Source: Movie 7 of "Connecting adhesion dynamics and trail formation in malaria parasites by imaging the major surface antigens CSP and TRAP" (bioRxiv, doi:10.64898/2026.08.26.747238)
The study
The authors image fluorescently tagged surface proteins of Plasmodium berghei sporozoites, the crescent-shaped stage transmitted by mosquitoes, while they glide on glass. TRAP is a membrane-spanning adhesin, stored in secretory vesicles (micronemes), that is thought to link the substrate to the parasite's actomyosin motor.

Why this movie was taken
It is one of two movies given for the same figure panel, showing TRAP during gliding. The parasite carries GFP-tagged endogenous TRAP; no inhibitor is mentioned for this panel. Salivary gland sporozoites were imaged in medium on a glass-bottom dish by orbital ring TIRF, which excites mainly fluorophores close to the glass, so TRAP higher up in the cell contributes little signal. Panels appear to be: left, GFP-TRAP TIRF signal in inverted grey (darker means more signal); middle, transmitted light (DIC); right, merge with GFP-TRAP in magenta. The panels carry no text labels, and the apical end is not marked. One frame per second, 200 frames, printed clock 00:00 to 03:19 (min:s). Scale bar 5 µm.

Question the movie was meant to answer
Where is TRAP signal found near the glass, and how does it behave over time relative to the parasite and the substrate as the sporozoite moves?

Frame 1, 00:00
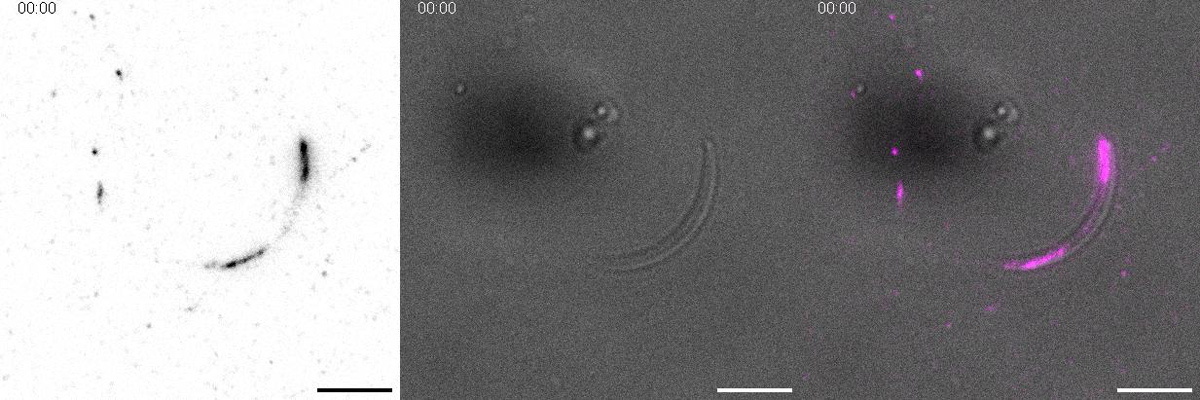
A single *Plasmodium* sporozoite lies on the glass, a polarised crescent about 12 µm long. In other work, sporozoites secrete TRAP from micronemes at the apical (front) end. TRAP's extracellular part binds the substrate, while its cytoplasmic tail is thought to couple to actin filaments that myosin, anchored beneath the plasma membrane, drives rearward. If the adhesin holds, the parasite slides forward, usually in circles because its body is curved. Adhesions must also release, and proteolytic shedding can leave TRAP behind.

Here GFP-TRAP is concentrated near the glass at both ends: a dense, compact patch at one and a longer, uneven streak at the other, with only weak signal along the middle, although DIC shows a continuous body. The middle may be arched away from the glass or simply hold less TRAP near it. The signal could be surface adhesin or micronemal TRAP lying close to the membrane, since TIRF reaches a little way into the cell. One frame cannot tell which end leads or whether the parasite is moving. Puncta on the glass away from the cell, some roughly continuing its curve, could be TRAP shed on an earlier lap, or unrelated debris. The test is whether patches travel with the parasite, stay fixed to the glass while it passes, or remain behind.

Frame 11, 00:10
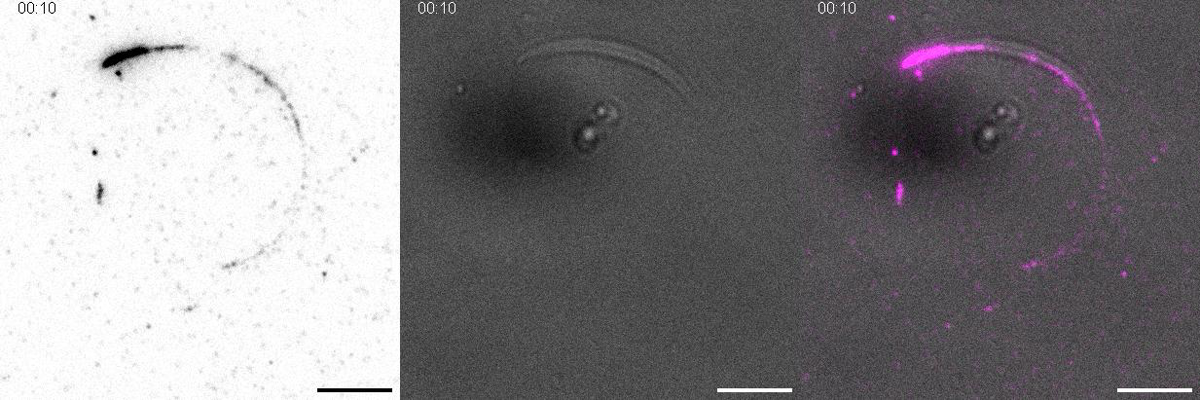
The sporozoite glides forward along an arc with the dense TRAP patch leading. Because sporozoites in other work glide apical end first, this is probably the apical end. It covers about 16 µm in 10 s, averaging 1.6 µm/s and slowing somewhat in the second half.

TRAP behaves in two ways. The front patch travels with the tip and grows denser, probably as more TRAP is secreted or as the apex presses closer to the glass. From 00:07 to 00:10, however, its rear limit hardly moves on the glass while the tip advances, stretching the signal into a streak. That fits substrate-bound TRAP sliding rearward relative to the cell, though new contacts forming behind the tip could look similar.

Rear adhesions also release: TRAP at the original tail site fades but persists there after the body leaves, with a sparse trail tracing the path. These remnants were probably shed or torn off. The older puncta stay fixed ahead on the glass, but their origin remains unproven.

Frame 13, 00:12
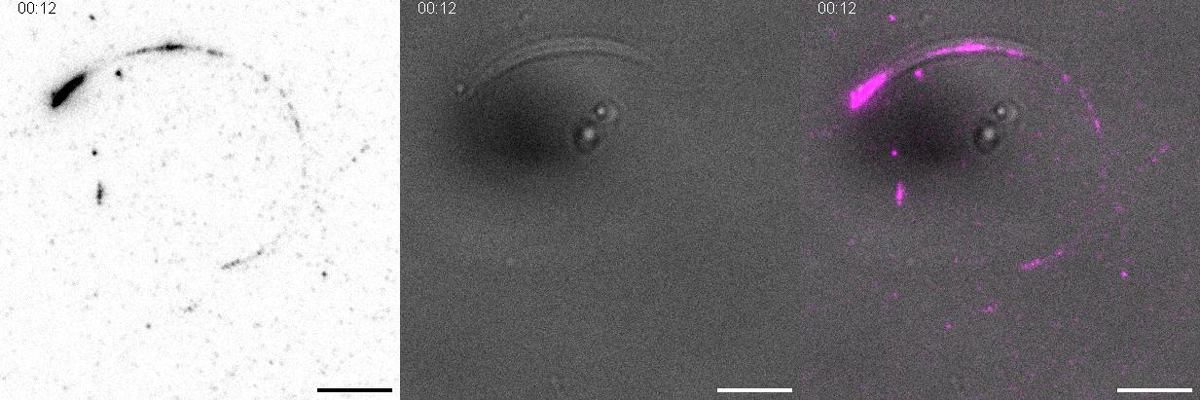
The sporozoite's TRAP splits into two populations: a front pool that rides with the cell, and a contact that stays on the glass while the cell slides over it. The tip speeds up, covering about 4 µm in 2 s, and its dense patch goes with it. The streak behind it keeps nearly the same place on the glass, so it shifts rearward relative to the cell and now lies under the middle of the body. By 00:12 a gap with very little signal separates the two.

This strengthens the idea that substrate-bound TRAP is translocated rearward, probably by the actomyosin motor, although TIRF cannot show the force. The streak also becomes denser in one spot at 00:12, from TRAP gathering there or from the membrane pressing closer. Losing the stretched connection as the tip accelerates suggests that front contacts released, but the body lifting off the glass would look the same.

At the rear, TRAP fades into a fixed, broken trail as the tail withdraws, consistent with continued adhesion turnover and shedding.

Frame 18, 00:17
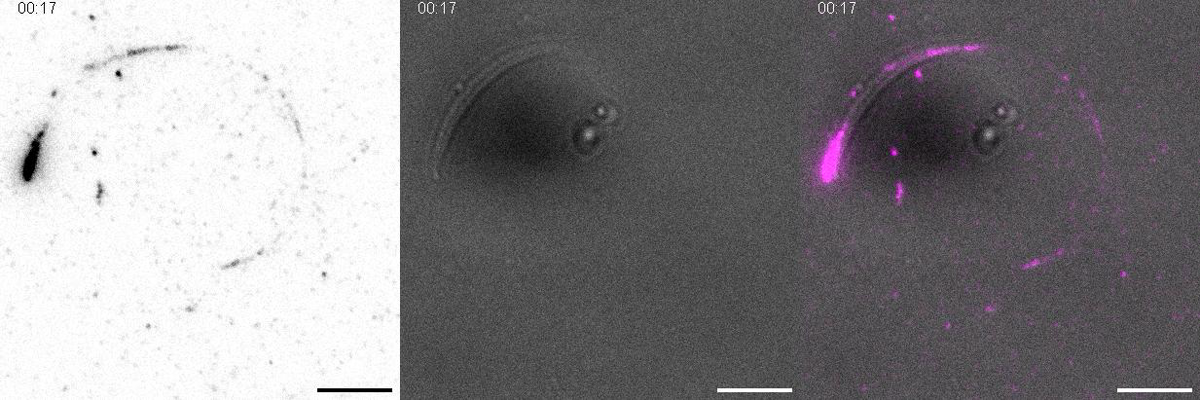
The sporozoite keeps gliding but slows, its tip falling from about 1.5 to 0.7 µm/s, while the mid-body contact becomes its rear contact. The dense TRAP patch still rides at the tip. The streak stays on nearly the same stretch of glass as the body slides over it, so by 00:17 its back edge meets the tail. Its densest spot, still there at 00:15, fades, so the old contact is probably releasing before the tail clears it.

The streak also gains about 3 µm of weak signal at its front edge, so it is not simply one fixed patch moving rearward in the cell. New TRAP contacts may be forming, or membrane may be settling onto the glass.

The newly vacated stretch keeps little TRAP, so deposition is uneven. One punctum behind the tip stays put, but it nearly coincides with a particle already visible in DIC at 00:12, making it weak evidence for shedding.

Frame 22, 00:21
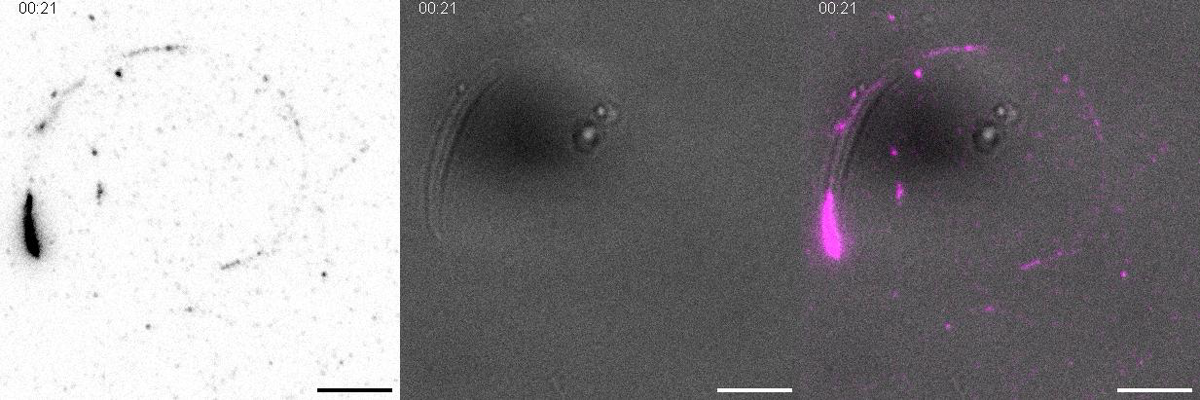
The sporozoite moves in a stick-slip way: its tip creeps at about 0.7-1.0 µm/s, then jumps roughly 2.5 µm between 00:20 and 00:21. In that same second the rear TRAP streak breaks near the tail, leaving a faint strip on the glass as the body pulls off it. Loss of a rear contact may have freed the cell, although the jump could equally have torn it loose; one frame per second cannot give the order.

The dense front patch shortens during the creep, then stretches from about 3 to 4 µm because its rear limit advances less than the tip. This repeats the earlier stretching and again fits substrate-bound TRAP lagging behind the apex.

My account of the streak as a contact held on the glass now needs revising. Its front edge keeps pace with the parasite, even through the jump, and only its back part stays put. The rear half is therefore probably a cell-fixed contact zone, beyond an arched middle, that leaves TRAP behind.

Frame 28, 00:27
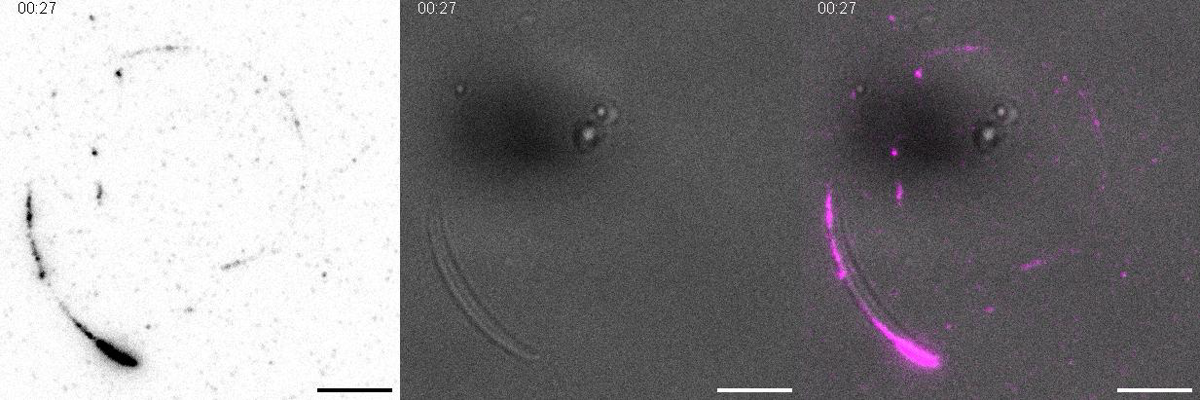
The sporozoite now shows substrate-fixed and cell-fixed TRAP side by side. As the tip runs at about 2 µm/s until 00:24, the rear of its dense TRAP patch splits off at 00:22 and holds its place on the glass through 00:27. The parasite slides over it almost to the tail, so this TRAP moves rearward relative to the cell at gliding speed. This is the clearest evidence yet for a substrate-bound adhesion; whether it is still coupled to the motor or already shed beneath the body cannot be told.

A second punctum, at the front edge of the rear pool, stays about 8.7 µm behind the tip and passes the fixed spot between 00:23 and 00:24. So some rear TRAP is carried by the cell. It could mark a rear contact zone set by body shape, or TRAP still stored inside the cell and lying close to the membrane; microneme-like signal at both the apical and posterior ends has been described for another sporozoite protein (PMC4948853).

From 00:25 the parasite slows to about 1.2-1.4 µm/s, and the front patch again trails a thin, lagging streak, probably new adhesions. The 00:21 jump now looks like the start of a fast run rather than a single slip.

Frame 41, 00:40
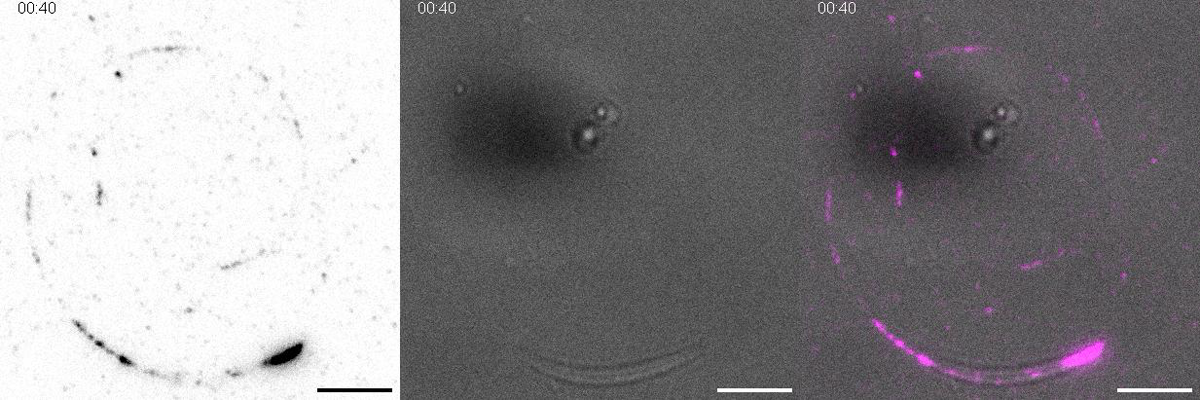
The sporozoite now carries one stretch of TRAP through the whole passage from near its front to behind its tail. The thin streak trailing the front patch at 00:27 keeps its place on the glass while the body slides over it. It strengthens under the rear half by 00:31-00:34, then breaks into fading beads. By 00:40 DIC shows the tail has cleared nearly all of this roughly 4.5 µm stretch, leaving TRAP that was probably shed or torn off.

A fainter punctum still travels about 8.7 µm behind the tip until 00:36, passing over the fixed streak. I therefore refine my cell-fixed rear zone: the cell sets where contact occurs, but much of the TRAP within it is held by the glass and replaced as the parasite advances.

The tip slows from about 1.4 to 0.5 µm/s while keeping its dense patch. Slow rear release could add drag, but weaker traction at the front would also fit.

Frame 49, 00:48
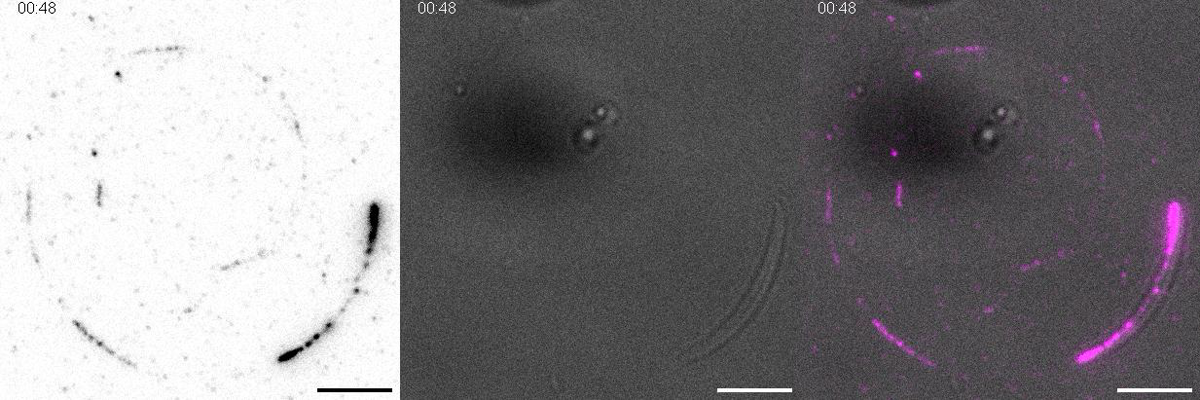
The sporozoite breaks out of its slow phase by splitting its front TRAP pool again. From 00:41 to 00:43 the tip runs at about 2.1 µm/s, while a roughly 3 µm stretch of TRAP stays where the front patch lay at 00:41. A dense patch of similar length nevertheless rides on at the tip. That suggests resupply, probably by secretion, although TRAP moving closer to the glass would look the same.

The rear bead at the end of the old trail fades as the tail clears it, around the start of the run. The tip then slows steadily to about 0.7 µm/s by 00:48, as the tail reaches the newly held stretch. This repeat favours rear adhesion as drag, without proving it.

The held stretch strengthens under the rear half, and its forward beads brighten late, supporting a cell-fixed contact zone acting on glass-bound TRAP. The tail leaves little TRAP along about 10 µm of newly vacated path, so deposition is episodic, perhaps set where the front lingers.

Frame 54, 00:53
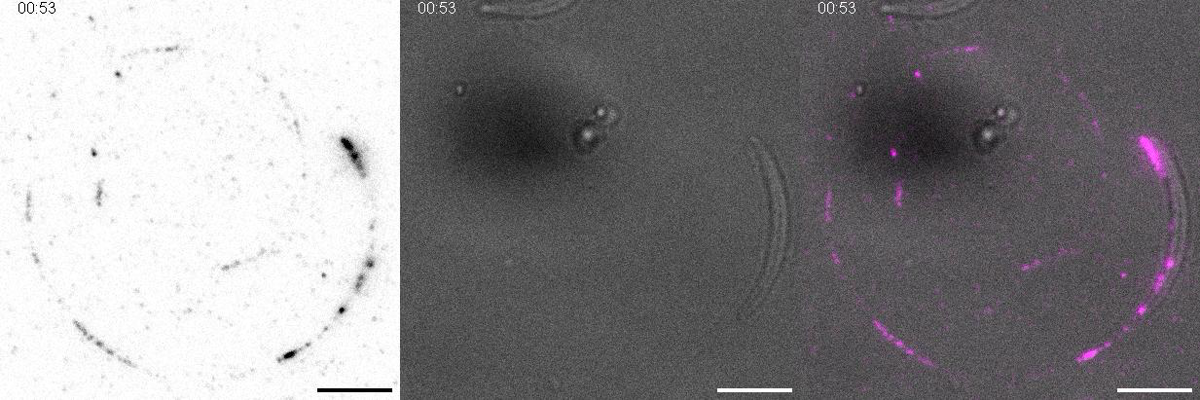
The sporozoite pulls its tail off the dense rear TRAP contact and surges, then slows again with that contact behind it. The tip peaks near 1.6 µm/s at 00:49-00:50 and falls to about 0.7 µm/s by 00:52. The abandoned TRAP stays fixed on the glass and fades, joined to the tail by a faint beaded trail. Release may have helped the surge, but slowing afterwards argues against drag from this contact as the only brake. Weaker front traction or drag from remaining contacts could contribute.

This time most TRAP beneath the body travels with the cell. Puncta keep pace about 6.3 and 8.7 µm behind the tip, and another rides at the tail. The forward beads I called glass-bound at 00:48 therefore include cell-fixed TRAP. Set contact sites would explain this, but so would TRAP-loaded vesicles inside the cell lying near the membrane.

The front patch dims from 00:51 and its rear limit advances with the tip, leaving no new held stretch. Secretion may be lagging behind turnover, or the apex may be lifting slightly.

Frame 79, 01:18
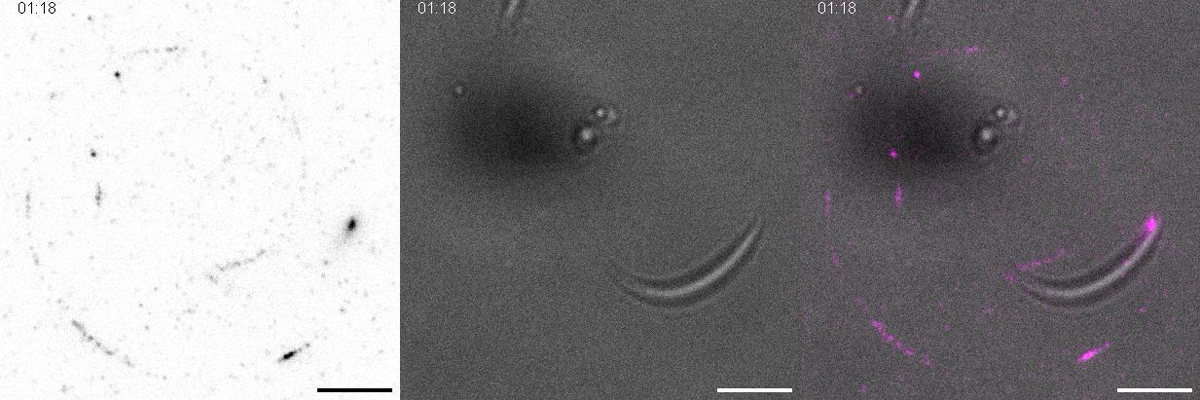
The sporozoite partly detaches from the glass, leaves its roughly 23 µm circle for a tighter one about 12 µm across, then grips again. By 01:01 GFP-TRAP remains only as a small front patch and a faint tail spot, while the DIC contrast of the body strengthens. Both fit a body lifted off the glass, which also favours lifting over lagging secretion for the dimming at 00:51. The tip averages only about 0.6 µm/s from 00:57.

At 01:04 the tail signal disappears and a very dense, roughly 3 µm TRAP patch forms at the tip. The tip then runs at about 2.6 µm/s to 01:07, faster than on most of the first circle, although DIC still shows the rear raised. Strong front traction without a rear contact to drag on would explain this. It slows to about 1.0-1.4 µm/s as the body settles, then averages about 1.9 µm/s to 01:14. Beads reappear beneath the body at 01:10 as it flattens, then vanish by 01:18 as the front patch shrinks, suggesting renewed lifting.

The new path keeps almost no TRAP beyond one faint strip. Slow gliding with a small patch near 01:01 left no deposit, and fast passage of a dense patch left little, so neither lingering nor a dense front alone seems enough; firm body contact probably also matters.

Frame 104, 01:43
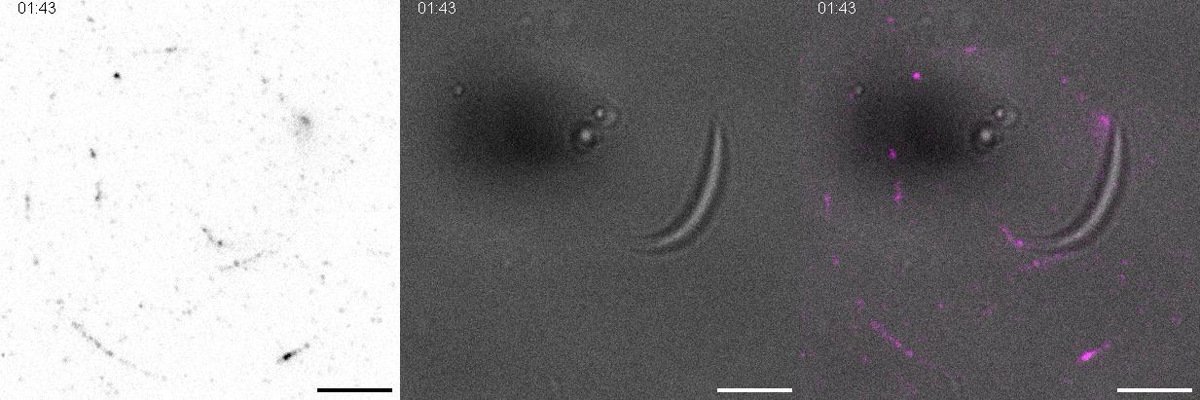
The sporozoite loses almost all TRAP contact, stalls for about 17 s, glides briefly once its front grips again, then swings around its tail. At 01:22-01:26 it has almost no TRAP signal of its own, while older deposits stay visible on the glass, so this is the parasite lifting rather than lost focus. Its body swings and slips back along its curve, leaving the tip about 3 µm behind its 01:18 position by 01:30. That is probably passive movement on a weak tether, perhaps other adhesins or undetected TRAP.

A diffuse front signal flickers from 01:30 and condenses into a dense patch at 01:36; a tail contact follows at 01:37-01:38. By 01:39 the tip has advanced about 2.4 µm and the tail about 2 µm, so productive traction seems to need close front contact, with motor coupling inferred.

The front patch then weakens. From 01:39 to 01:43 the tip sweeps about 7 µm, yet the tail moves only about 1-1.5 µm, leaving a beaded TRAP strip of about that length. Most of this is rotation of a raised body around its tail, like the waving of sporozoites held at one end (PMC12583564), rather than gliding. The front patch is diffuse by 01:43, so grip is failing again, while the tail contact holds.

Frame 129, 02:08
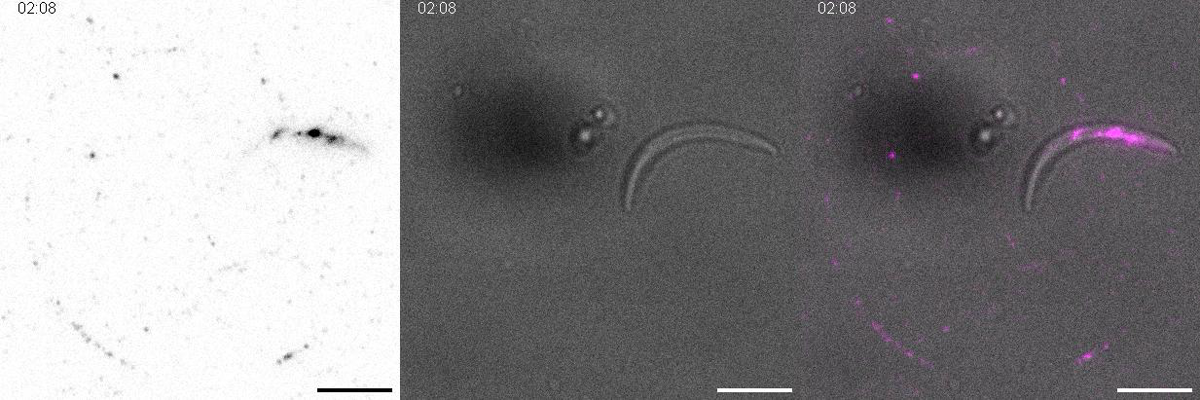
The sporozoite loses its front grip, stays tethered by its tail, rolls onto its other side and then re-adheres. By 01:47 the TRAP patch at the tip has faded and the body has swung about 5 µm around its tail, where a TRAP punctum remains near the pivot. From 01:51 to 02:00 it stalls, looking straighter and high-contrast in DIC, probably a raised crescent seen nearly edge-on.

By 02:04 it lies flat with its curve reversed, and beaded TRAP lines about 4 µm of its front half. Such rapid recovery suggests existing TRAP coming close to the glass, although secretion may add to it.

By 02:08 the tip has advanced about 3 µm (0.7-0.8 µm/s), turning the opposite way from 01:43, so the turning direction follows which side faces the glass. The beaded zone shifts only about 0.5 µm, so it falls back relative to the cell, consistent with motor-driven traction. Unlike earlier, no dense patch rides at the tip: forward movement can run on contacts farther back.

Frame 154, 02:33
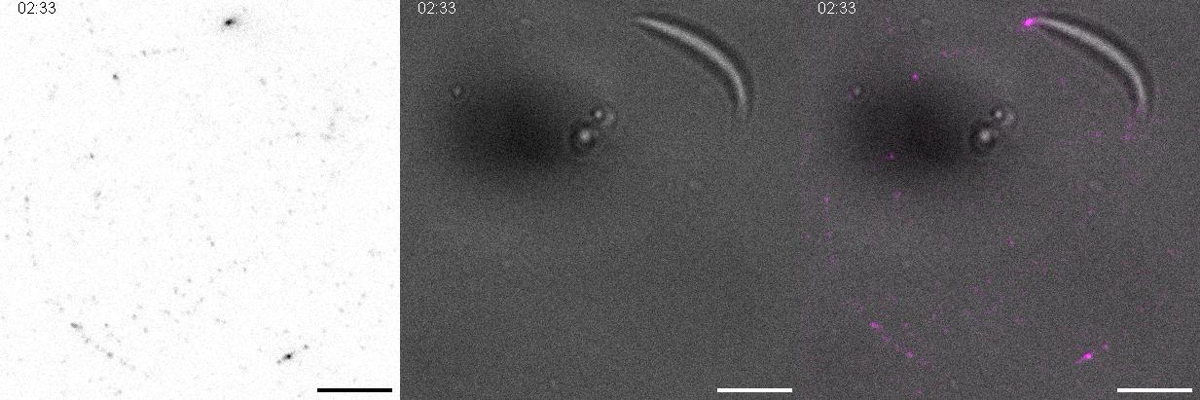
The sporozoite slides right over its new contact before rearing up. From 02:08 to 02:11 the beaded TRAP keeps nearly the same place on the glass while the tail advances about 8 µm along its curve, most of it in 2 s. The contact therefore passes from the front half to the tail end, as glass-bound TRAP should. Meanwhile the front lifts out of focus and the signal drops, so motor pull and passive tipping cannot be separated. At 02:12 DIC shows the cell nearly end-on, held only by its tail.

By 02:13 the raised body has tipped over to the opposite side, pivoting near the old contact. A faint beaded TRAP strip of about 3.5 µm stays fixed there to 02:33; the lifting cell probably took most TRAP with it and left a little torn off or shed. From 02:16 the far end swings 5-6 µm, and diffuse TRAP there condenses into a compact patch by 02:25. Because the pivot is the former tail, this end is probably the apex.

Yet the parasite barely moves for the next 8 s, so close front contact is not sufficient for gliding. The middle remains raised and the tail end shows only faint TRAP, so too little contact, or an unengaged motor, could explain the stall.

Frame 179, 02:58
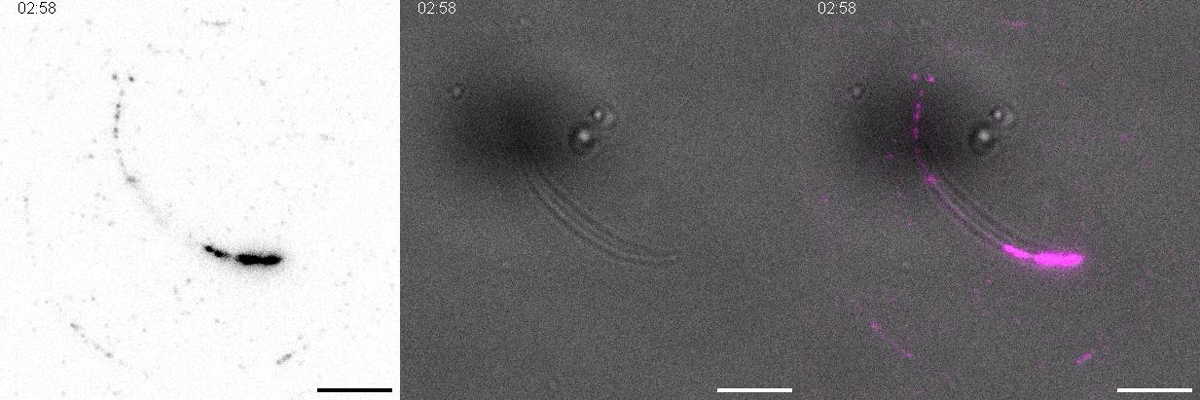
The sporozoite settles back onto the glass and resumes gliding with the end that gathered TRAP by 02:25 in front, strengthening its identification as apical. It is still stalled at 02:37, with a small patch and raised body. By 02:41 the patch is a dense 3 µm contact, the body lies flatter in DIC and the tip has advanced about 3.5 µm. This supports too little contact as the cause of the stall; added secretion remains possible. The tip averages about 1.9 µm/s to 02:46, then 1.2-1.4 µm/s.

The front contacts seen at 02:41 and 02:46 each leave beaded TRAP at nearly the same place on the glass while the body slides over it and a dense patch rides on. Glass-bound TRAP thus again moves rearward relative to the cell, and some remains as fading trail.

The 02:50 contact leaves little behind, and the front patch shrinks by 02:54 before growing dense again by 02:58. Gliding continues throughout, so front contact can fluctuate, and firm contact does not guarantee a lasting deposit.

